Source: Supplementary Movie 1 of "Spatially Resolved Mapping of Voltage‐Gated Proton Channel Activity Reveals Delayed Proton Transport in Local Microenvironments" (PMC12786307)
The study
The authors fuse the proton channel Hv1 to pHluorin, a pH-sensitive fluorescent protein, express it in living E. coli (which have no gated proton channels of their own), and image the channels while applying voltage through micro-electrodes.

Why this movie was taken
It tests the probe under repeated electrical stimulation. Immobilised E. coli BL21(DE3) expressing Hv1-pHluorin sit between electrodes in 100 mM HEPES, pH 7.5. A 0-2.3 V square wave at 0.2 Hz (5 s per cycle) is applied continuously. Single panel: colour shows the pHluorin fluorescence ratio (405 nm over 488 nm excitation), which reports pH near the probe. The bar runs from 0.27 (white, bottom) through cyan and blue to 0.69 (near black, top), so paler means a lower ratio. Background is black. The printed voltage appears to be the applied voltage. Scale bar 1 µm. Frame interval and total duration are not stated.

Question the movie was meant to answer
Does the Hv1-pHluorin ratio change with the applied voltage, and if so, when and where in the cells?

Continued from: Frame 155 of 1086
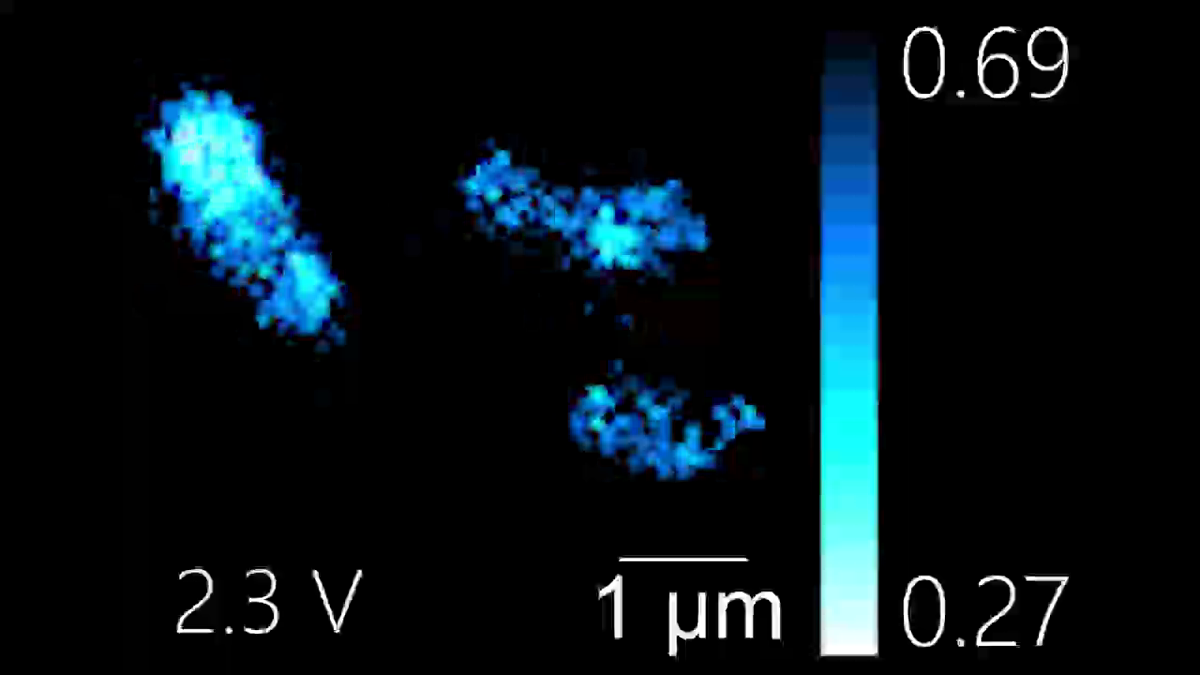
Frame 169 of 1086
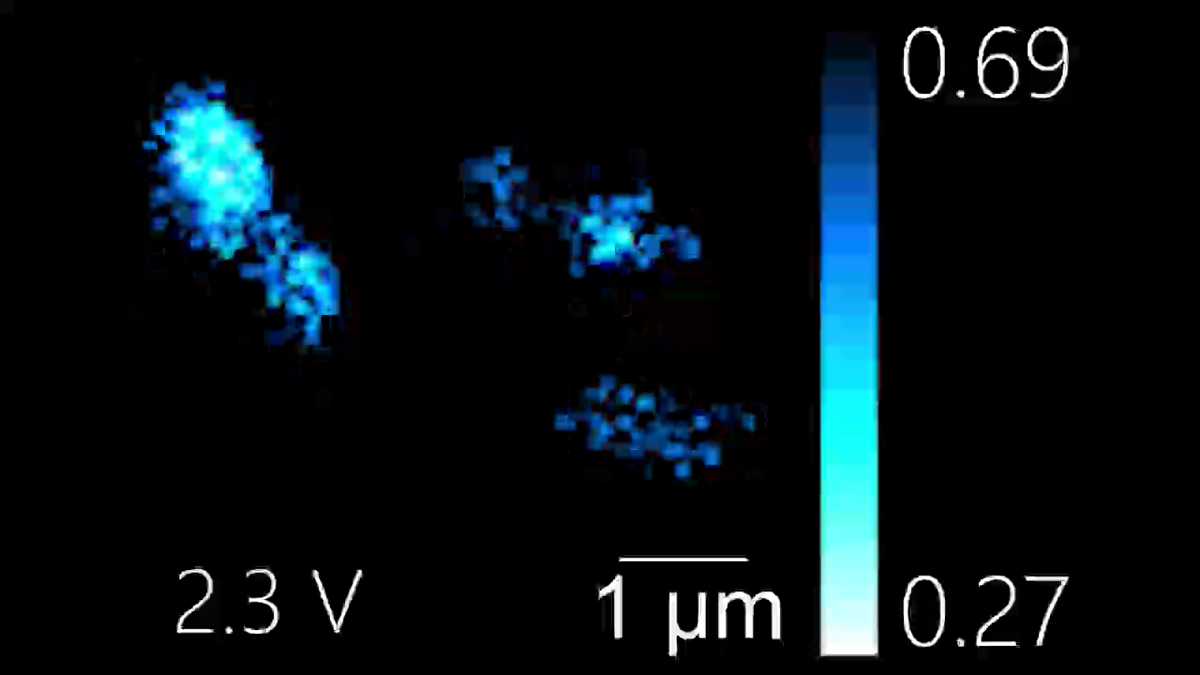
Hv1 has now had longer to open at 2.3 V, and the rise in ratio grows in every cell, as alkalinisation by proton exit would predict. About 0.45 s after the step, if half-cycles are equal, the lower cell has lost its low-ratio patches and thinned to about 0.62-0.64. The upper cell's pole and flank and the rod's second half thin as well.

The best-filled regions follow. The rod's first-half core climbs unevenly from about 0.38 to 0.41-0.44, and the upper cell's mid-body spot from about 0.51 to 0.57. Cytoplasmic buffers should spread a pH rise through a whole cell, so movement of poles, mid-bodies and cores in the same direction supports a cell-wide change.

Regions that began at higher ratios empty first, probably because a similar rise carries them past the scale's upper limit sooner. Weak signal dropping out may add to this, since alkalinisation itself dims ratiometric pHluorin's 488 nm-excited signal. A return at 0 V would strengthen the case for gating.

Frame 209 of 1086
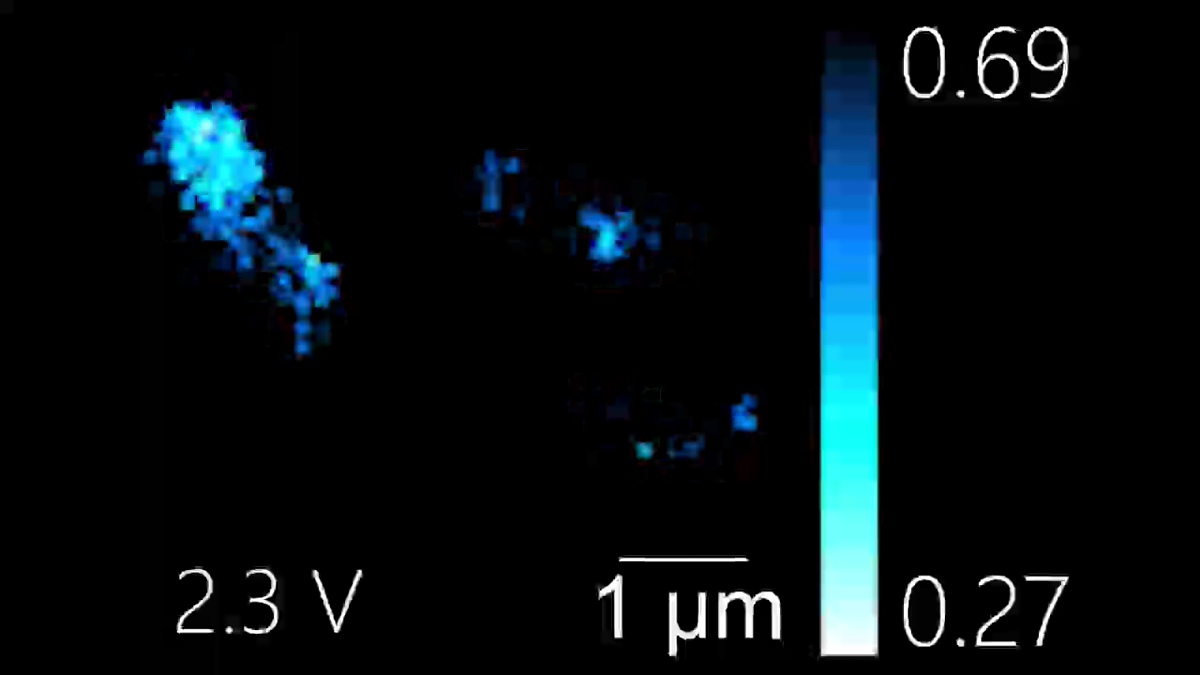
With the voltage held at 2.3 V, the bacteria keep moving the way growing Hv1 opening would predict, now for roughly 1.25 s after the step if half-cycles are equal. The lower cell fades most, from a sparse body to a few isolated patches near 0.65. The upper cell's pole and flank thin, and its mid-body spot rises from about 0.58 to 0.63. The rod's first-half core rises steadily from about 0.42 to 0.48 while its margins empty, and its second half thins and rises too.

Slow channel opening against cytoplasmic buffering could produce this gradual alkalinisation, and the shared rise in well-filled and sparse regions makes random pixel loss a poor explanation.

The order, weakest regions first, does not separate pH from falling fluorescence. Regions already near the top of the scale would leave it first if the ratio rose everywhere, but dimming or defocus would also erase them first. Refilling after 0 V would count against permanent bleaching.

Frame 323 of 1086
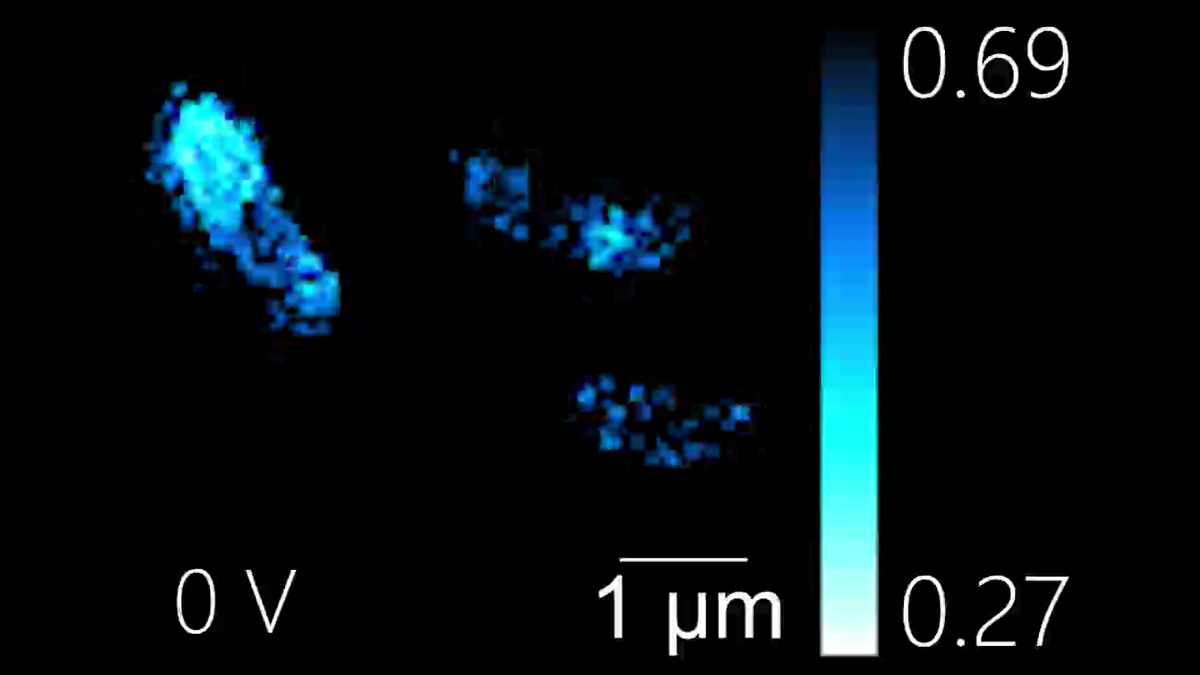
Hv1 now shows a full voltage-linked reversal. Late at 2.3 V, the upper and lower cells fade almost completely and the rod's first-half core reaches about 0.53. After the step to 0 V, all three groups begin to refill within about 0.1-0.3 s and keep doing so for the roughly 1.1 s seen here. The rod's core falls to about 0.44, half of that fall taking some 0.4 s, and the upper cell's mid-body spot returns near 0.58-0.60. The neighbours regain only about half of the area they filled before the 2.3 V phase.

Proton exit while Hv1 is open, then closure and re-acidification by inward leak and metabolism, would explain this order. Refilling argues against permanent bleaching as the whole cause. Step timing supports equal half-cycles near 2.5 s.

A shared driver remains possible: 2.3 V can split water, so electrode reactions could shift outside pH, and the field could move cells out of focus. The rod does not shift sideways, but focus cannot be checked. The first 0 V phase also brought a gradual shared fall, so this is its second occurrence; a non-conducting Hv1 mutant would separate these causes.

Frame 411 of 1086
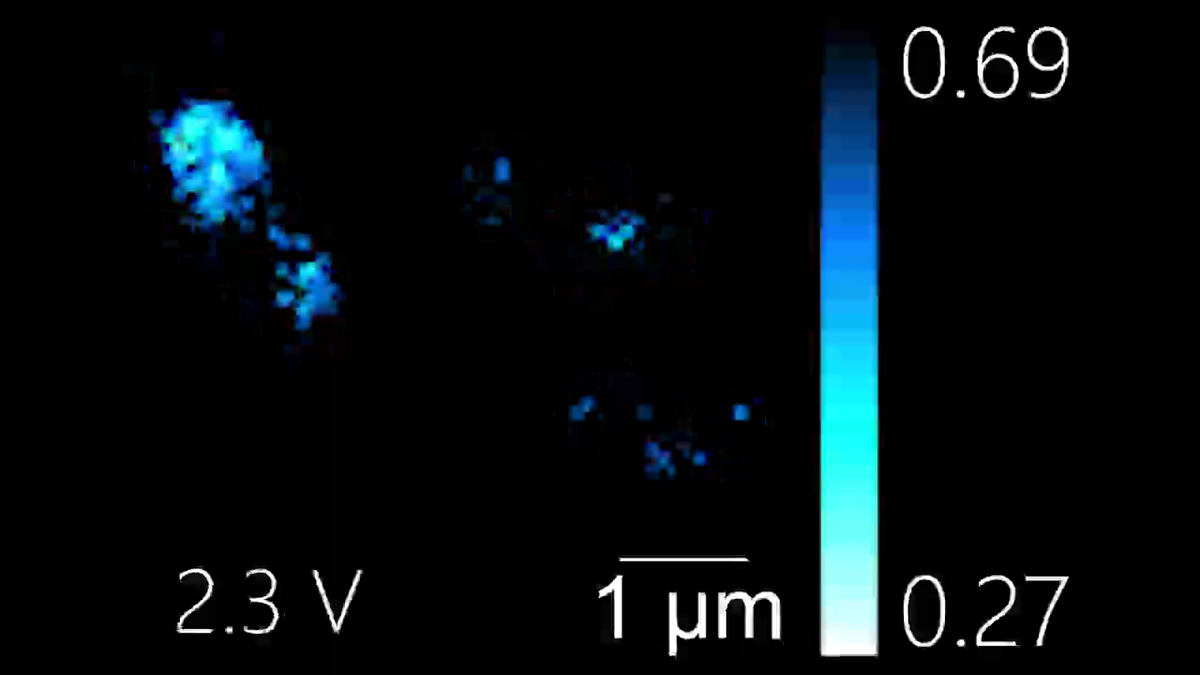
Hv1 now meets its second rise to 2.3 V in this movie, and the bacteria respond together again, in the direction proton exit predicts. During the rest of 0 V, every cell continues the slow re-acidification expected with the channel closed: the rod's first-half core drifts from about 0.44 to 0.40, and both neighbours fill steadily. Just after the step all groups are still well filled. Then, within about 0.35 s, the rod's core rises to roughly 0.48, its midsection empties, and both neighbours lose more than half of their area. The upper cell's mid-body spot rises to about 0.63 and thins with the rest of that cell, though it survives longest.

The short lag fits Hv1's slow opening. Repetition makes unrelated drift or noise unlikely, though a voltage-linked focus or electrode effect remains.

The neighbours empty faster than at the previous rise. They started less filled and nearer the top of the scale, so the same rise would carry them past it sooner, without any change in gating. The change must persist to count as a sustained response.

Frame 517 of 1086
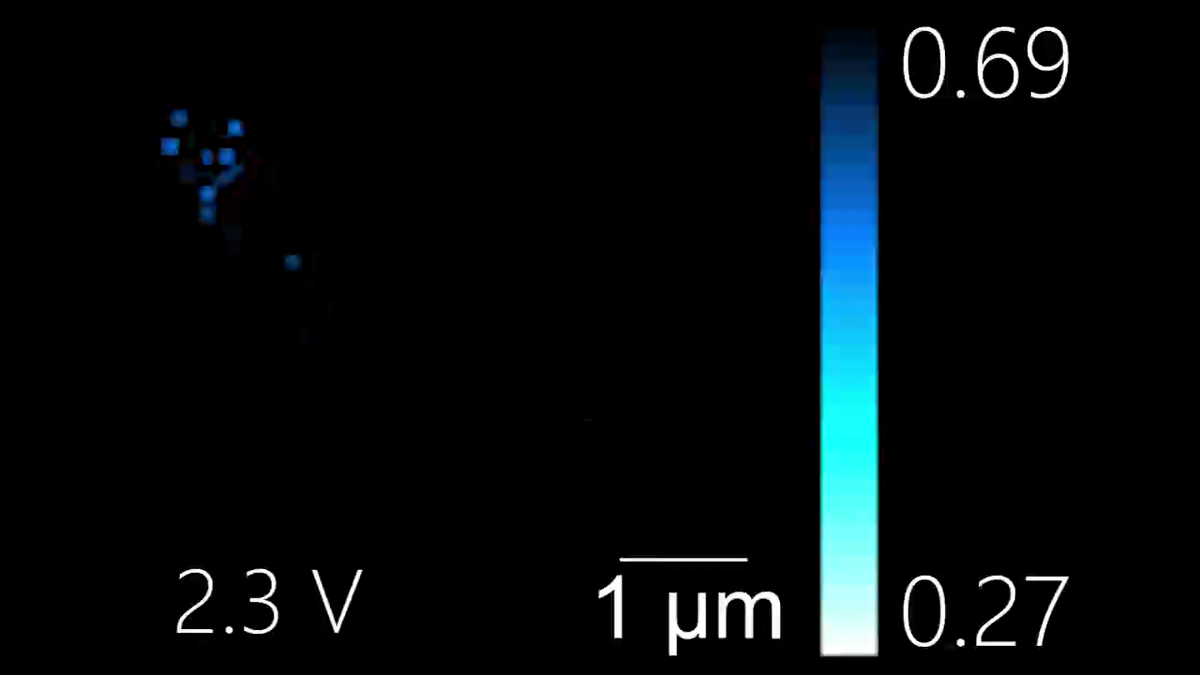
The bacteria now show the sustained response I asked for. Under continued 2.3 V, for about 2 s, the change grows without reversing. In other work Hv1 shows little inactivation, so continued proton exit would keep raising cytoplasmic pH until depletion or inward leak balanced it. The neighbours go first and are essentially gone midway, including the upper cell's mid-body spot. The elongated rod's first-half core rises from roughly 0.48 to 0.63, close to the top of the scale, its second half thinning ahead of it, then the first half loses much of what remains in the last measurements.

The core fills completely at first and empties only as its surviving pixels approach 0.6 and above. That is what a cell-wide rise beyond the displayed range should look like, so pixel loss here need not mean lost fluorescence, although dimming may contribute.

The rod ends much emptier than late in the previous 2.3 V phase. Incomplete recovery beforehand, bleaching or an accumulating electrode effect may add to any gating. Refilling at 0 V would again count against permanent bleaching or cell loss.

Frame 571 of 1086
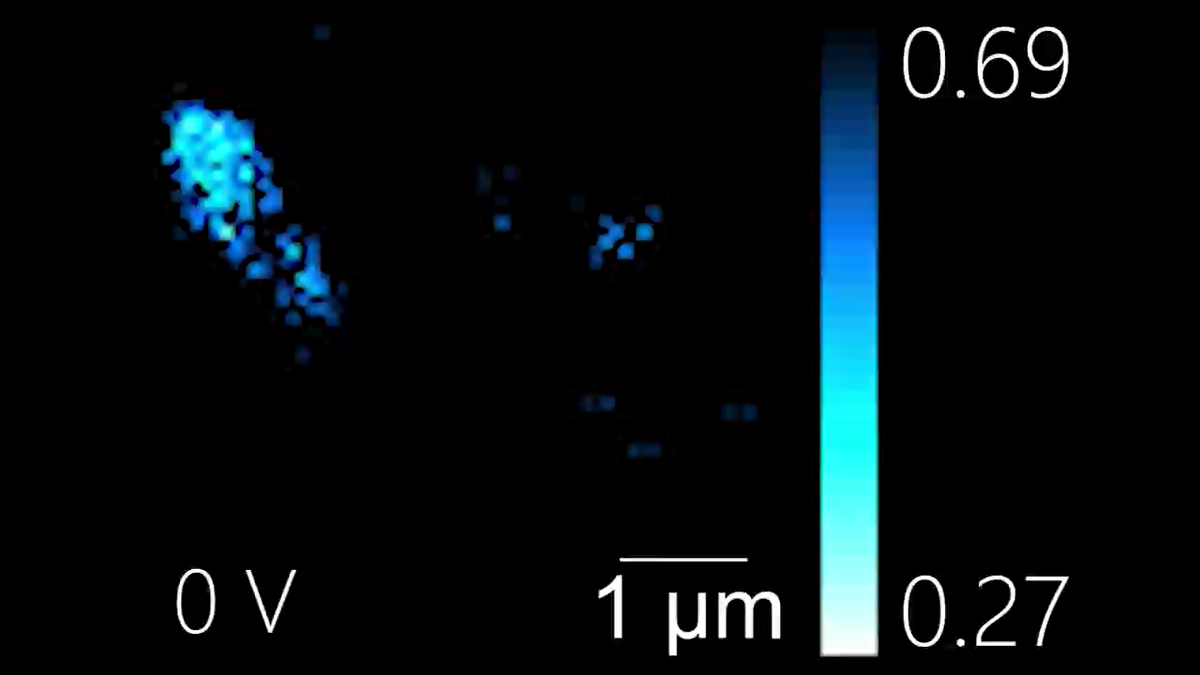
Returning to 0 V should close Hv1, and the bacteria again begin to reverse, so the Hv1-pHluorin ratio has another voltage-linked recovery. The elongated rod leads: its first half is emptiest just after the step, partly refills within about 0.15 s, then fills in and falls unevenly from about 0.65 to roughly 0.52 in the core over about 1 s. Two phases would fit brief inward flow through Hv1 before it shuts, then slower re-acidification by leak and metabolism, but that is a guess, because crossing the top of the scale can also make the first refilling look abrupt.

The rod's second half recovers less. The neighbours return only as scattered pixels near 0.65, about a tenth of their area, whereas after the previous step they regained about half over a similar time. Refilling rules out loss of the rod or permanent bleaching as the whole cause of its fade. The weaker recovery could reflect a larger proton deficit, but partial bleaching, lasting electrode effects or gradual defocus would also fit; a full return later at 0 V would favour pH.

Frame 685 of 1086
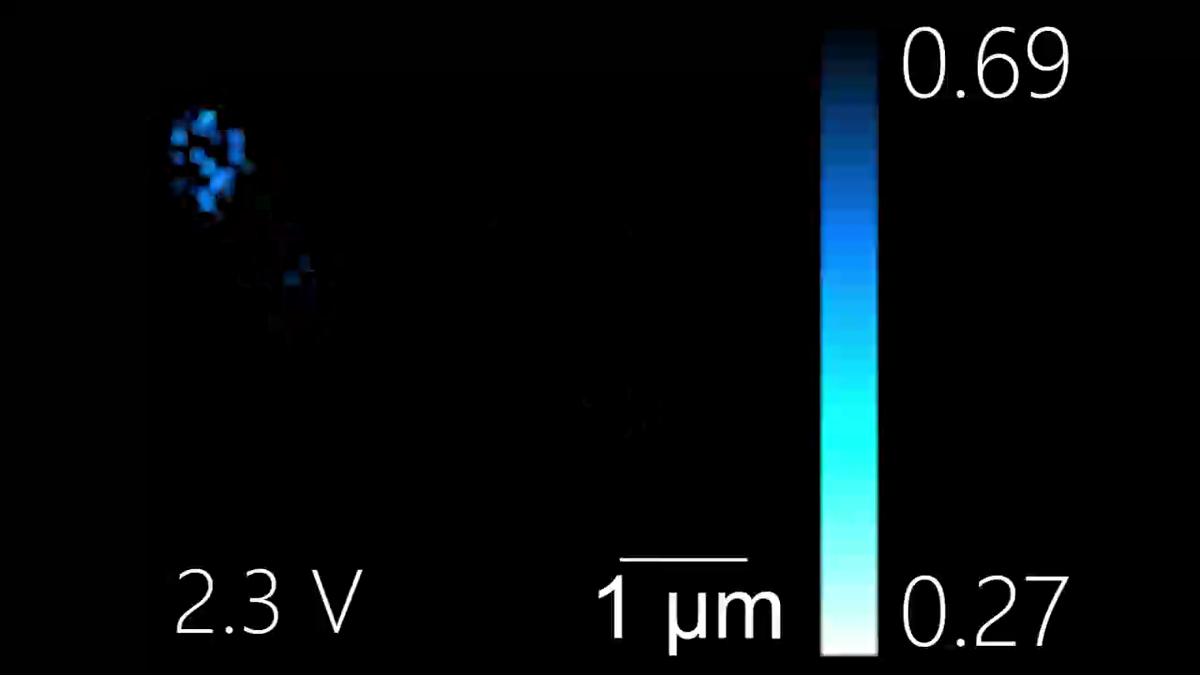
Hv1 meets its third rise to 2.3 V in this movie, and the bacteria again respond together after an incomplete recovery. Through the rest of 0 V, the elongated rod's first-half core levels off near 0.50, instead of returning to the 0.40 seen before the previous rise, and the neighbours refill only sparsely. The full return that would have favoured pH did not come. Proton exit outpacing leak and metabolic acid production over each cycle could raise the baseline this way, but so could partial bleaching, defocus or lasting electrode effects.

The rod is still filled just after the step. About 0.4 s later the neighbours are gone and the rod's first half has thinned; by about 0.8 s its remaining pixels sit near 0.64 and its second half has almost vanished. Repetition strengthens the link to voltage, but a more alkaline cytoplasm should make Hv1 harder to open [PMC7718894], so this quicker emptying probably reflects a start nearer the display limit rather than faster gating.

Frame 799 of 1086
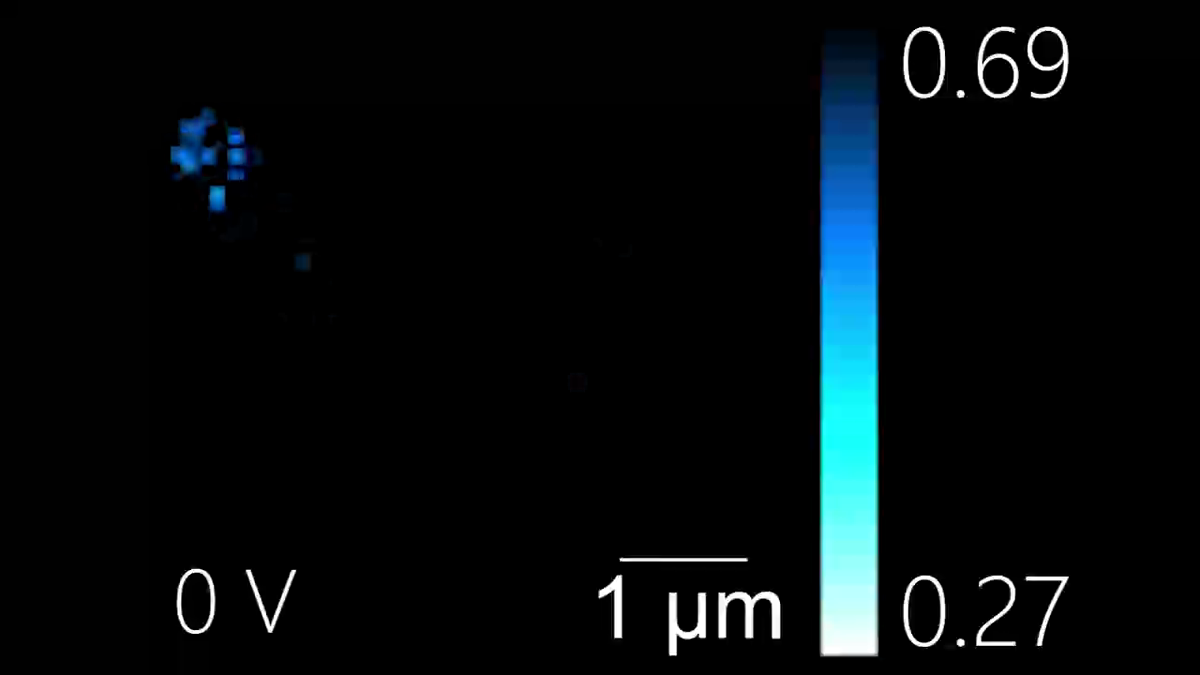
With 2.3 V still on, the bacteria continue in the direction Hv1-mediated proton exit predicts, and this time the response empties the elongated rod completely. Its first half shrinks to a few pixels near 0.65, then vanishes, apart from stray pixels, for roughly the last 0.4 s of the phase. Without a signal, the final ratio and pH cannot be read; they may simply lie above the scale.

After the step to 0 V, another reversal begins: the rod stays dark at first, isolated pixels return after about 0.2 s, and from about 0.3 s its first half refills, reaching nearly half its core by about 0.65 s, still near 0.65. That excludes cell loss or permanent bleaching as the whole cause. The dark lag is what a ratio far above the scale would give while leak and metabolism bring it down, but near a display limit small shifts also look large.

The rod's second half barely returns and the neighbours do not. Each cycle now fades further and recovers less, so a growing proton deficit remains possible, alongside partial bleaching or accumulating electrode effects.

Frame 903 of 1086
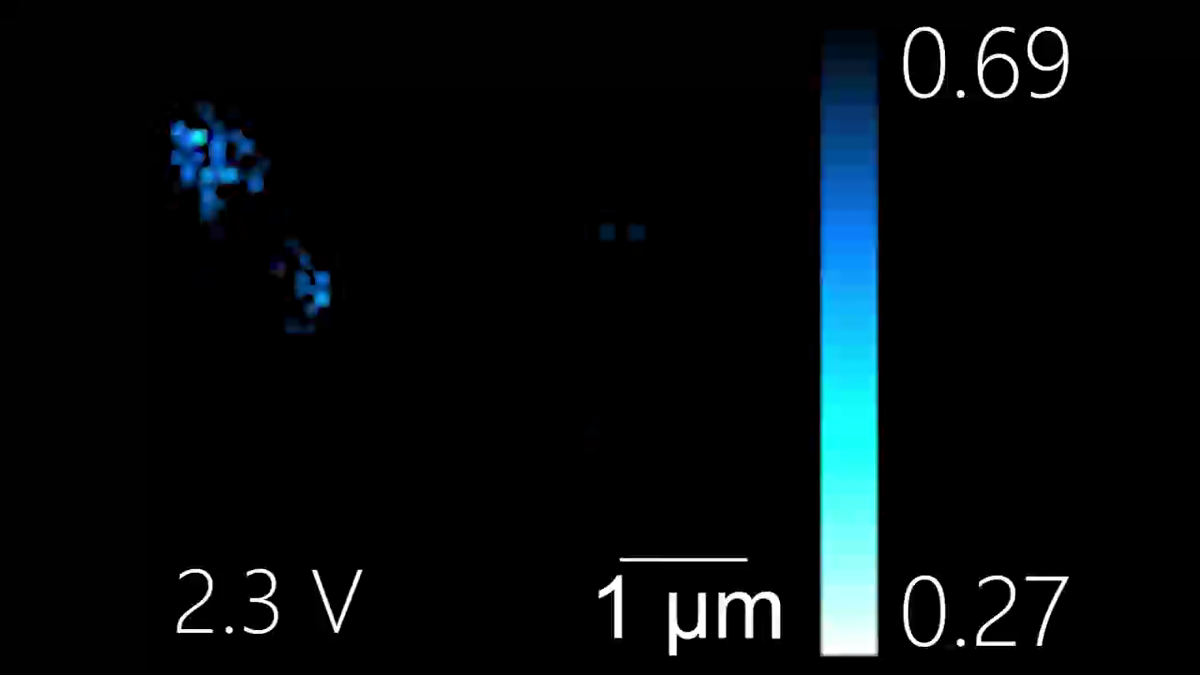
Hv1 should be shut for most of this interval, so protons can re-enter mainly through leak and metabolism, and the bacteria recover slowly and only in part. The elongated rod's first half keeps gaining pixels through most of the 0 V phase, from under half to about four fifths of its core, while its ratio eases from about 0.65 to 0.61. Its second half returns as a sparse, shifting patch, and the neighbours give only flickering pixels.

The rod's 0 V resting ratio has therefore risen again, from about 0.34 to 0.40, 0.50 and now 0.60. Proton exit outpacing recovery in each cycle could do this. So could partial bleaching: as the probe dims, any background left in the two images would weigh more in the ratio. Defocus or lasting electrode effects also fit, and the missing neighbours favour some loss of signal.

The voltage has just returned to 2.3 V. Over about 0.25 s the rod has begun to thin, but it has not emptied. That matches the lag seen at earlier rises, so this fourth rise is only starting.

